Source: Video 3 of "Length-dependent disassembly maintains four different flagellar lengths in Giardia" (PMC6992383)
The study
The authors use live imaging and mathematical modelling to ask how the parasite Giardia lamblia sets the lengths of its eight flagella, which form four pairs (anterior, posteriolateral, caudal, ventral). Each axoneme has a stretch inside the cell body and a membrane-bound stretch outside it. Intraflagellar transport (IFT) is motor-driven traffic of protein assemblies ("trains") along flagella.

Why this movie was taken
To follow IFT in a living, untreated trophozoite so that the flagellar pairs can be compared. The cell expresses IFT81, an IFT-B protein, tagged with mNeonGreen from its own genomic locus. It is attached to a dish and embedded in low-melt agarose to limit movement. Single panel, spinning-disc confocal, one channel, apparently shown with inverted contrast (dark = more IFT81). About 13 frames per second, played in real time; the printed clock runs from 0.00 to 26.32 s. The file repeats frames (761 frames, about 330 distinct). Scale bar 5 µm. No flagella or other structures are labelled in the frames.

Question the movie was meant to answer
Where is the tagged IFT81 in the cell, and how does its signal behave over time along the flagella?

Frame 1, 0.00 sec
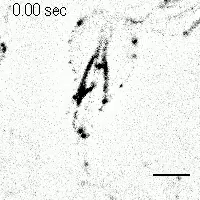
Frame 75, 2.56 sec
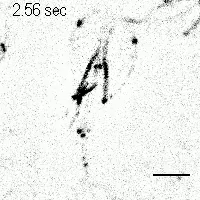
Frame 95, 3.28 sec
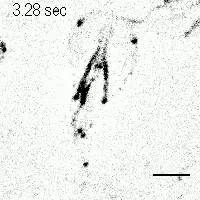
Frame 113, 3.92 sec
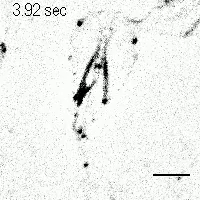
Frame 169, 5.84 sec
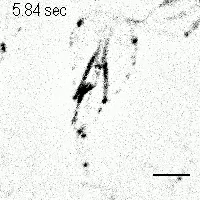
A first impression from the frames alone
A mobile flagellar segment about 3 µm long is filled with IFT81, with no equal on the other side of the cell. Seen in frames: the rod pivots freely, so it is probably outside the cytoplasm or at least not fixed in it. Yet it stays about as dense in IFT81 as the stationary tracks from 0 to 26 s. Other external stretches carry only sparse dots, and no similar rod lies beside the lighter track. Inference: it could be a lasting IFT81 store or jam of stalled trains in one ventral flagellum, a growing or younger flagellum with a heavier IFT load, or a large tip pool. Flagella of different age within one cell would matter for length control. Alternatives are two flagella lying together, a flagellum seen partly end-on, or the opposite member out of focus.

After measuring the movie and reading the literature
One-sided bright rod is probably the ventral flagella
In this one Giardia cell, the moving bright rod beside one flagellar track is most likely a stretch of the ventral flagella, probably both lying together, making slow strokes, so it is not good evidence that one flagellum differs from its partner; why it is so bright is untested.

Missing tests first: no axoneme marker, z-stack or bleach of the rod is available, so the number of flagella in it and the cause of its brightness are untested. Everything below concerns one cell.

The rod is real. It appears in 50 of 50 sample frames over 26 s, is about 3 µm long, and has IFT81 signal per length at least comparable to the intracellular posteriolateral tracks and roughly twenty times an external anterior flagellum. About 18% of its box is at display maximum, and the left-track line was off-centre, so ratios are approximate. No such rod lies beside the right track.

It does not pivot freely. It creeps, makes a one- or two-frame excursion and resets, 14 times at 0.6-5.6 s intervals. The crossbar (ventral pores in the paper's schematic), the stretch below it and the tail move with it (correlations 0.42-0.47); three other structures do not. A faint line joins crossbar and rod. This fits ventral flagella stroking slowly, and the paper states that ventral flagella kept beating in Video 3 and so were left out of its IFT measurements.

Why one-sided? Two arms are visible by eye, and an extra peak occurs in 5 of 6 averaged quiet windows. Against this, it shows in only 3 of 12 excursion frames and two peaks were resolved in 17 of 330 single frames at one radius. The paper draws and images the ventral pair to one side. The partner probably lies alongside, which removes the main reason to suspect flagella of different age, but a one-member store is not excluded.

Does it recur? An equal rod appears in neither of two other IFT81 movies; Video 2 has weaker one-sided strands, about 0.3 of the track. In Fig 2A, 1 of 12 IFT panels (IFT56) shows a near-identical rod and 3 more a thick one-sided stretch, by my reading; the IFT81 panel shows a thin loop. A dense rod is therefore not constant.

Brightness stays open. Two flagella give a factor of two, not the fourfold rod-to-tail step. Overlap in the optical section or a real accumulation could supply the rest. Total signal barely changes at resets, which weakens a pure overlap reading; sparse IFT81 on ventral flagella in fixed SIM weakens a standing store.

Verdict: observation confirmed; ventral assignment supported; age difference or one-flagellum store not supported. The rod is displayed in Fig 4A, and its like in Fig 2A, without comment. A z-stack with tubulin would decide.

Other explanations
1. Real IFT store or jam in the ventral flagella (both members): ~30%, compatible with the best explanation. For: rod/tail ~4x; IFT56 rod, and thick ventral-looking stretches with IFT57, IFT88, IFT121. Against: IFT81 panel shows only a thin loop; fixed SIM shows sparse IFT81GFP on ventral flagella.
2. Store in only ONE ventral flagellum, or a younger flagellum: ~8%. For: the lower arm is stronger and sharper; no second arm in 9 of 12 excursion frames. Against: second arm in 5 of 6 quiet windows. The paper says the ventral pair is built new together at division; that its members have the same age is my inference.
3. Extra intracellular axoneme, or assembly before division: ~5%. For: it ends near a PL pore. Against: fast sweeps coupled to crossbar and tail.
4. Left PL external flagellum folded back: ~4%. Against: trains leave (75,97) along another path.
5. Tip pool: ~7%. For: abrupt lower end. The tail may partly be the left anterior flagellum, so not excluded.
6. Opposite rod out of focus: ~5%. No moving counterpart in the SD map, but no z-stack.
7. Display saturation creates the rod: <2%. It hides ratios but leaves other externals faint.

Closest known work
PMC6992383 (opened; source, nearest): same cell in Fig 4A, same geometry with IFT56 in Fig 2A, ventral beating stated. Left as new: only the numbers for rod density and the 14 resets, in one cell.
PMC3150270 (passages opened): wild-type ventral flagella beat synchronously at 9 Hz; slow, erratic beating with pauses after PF16 knockdown. Same: ventral pair beating as a unit. Differs: DIC, no IFT; here slow strokes in an agarose-embedded cell.
PMC11148470 (abstract opening only): IFT in beating Leishmania flagella; no Giardia.
PMC4931700 (abstract opening only): basal body inheritance in Giardia; no IFT density.

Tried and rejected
Kymograph along the rod: no directional tracks resolved, whereas the same method shows two-way trains in the right anterior flagellum; saturation is a limit. Fourier analysis of rod angle: no dominant frequency. Peak-angle tracking jumped between features; replaced by low-angle edge. Two-peak count at one radius in single frames: 17 of 330, so mostly one resolved peak within the 15-78 degree sector, which counts against two arms; averaging was needed to see the second. Total intensity around resets: inconclusive because the box includes the saturated left track. Left PL density line was off-centre. Dimming and repeated frames do not account for the rod.

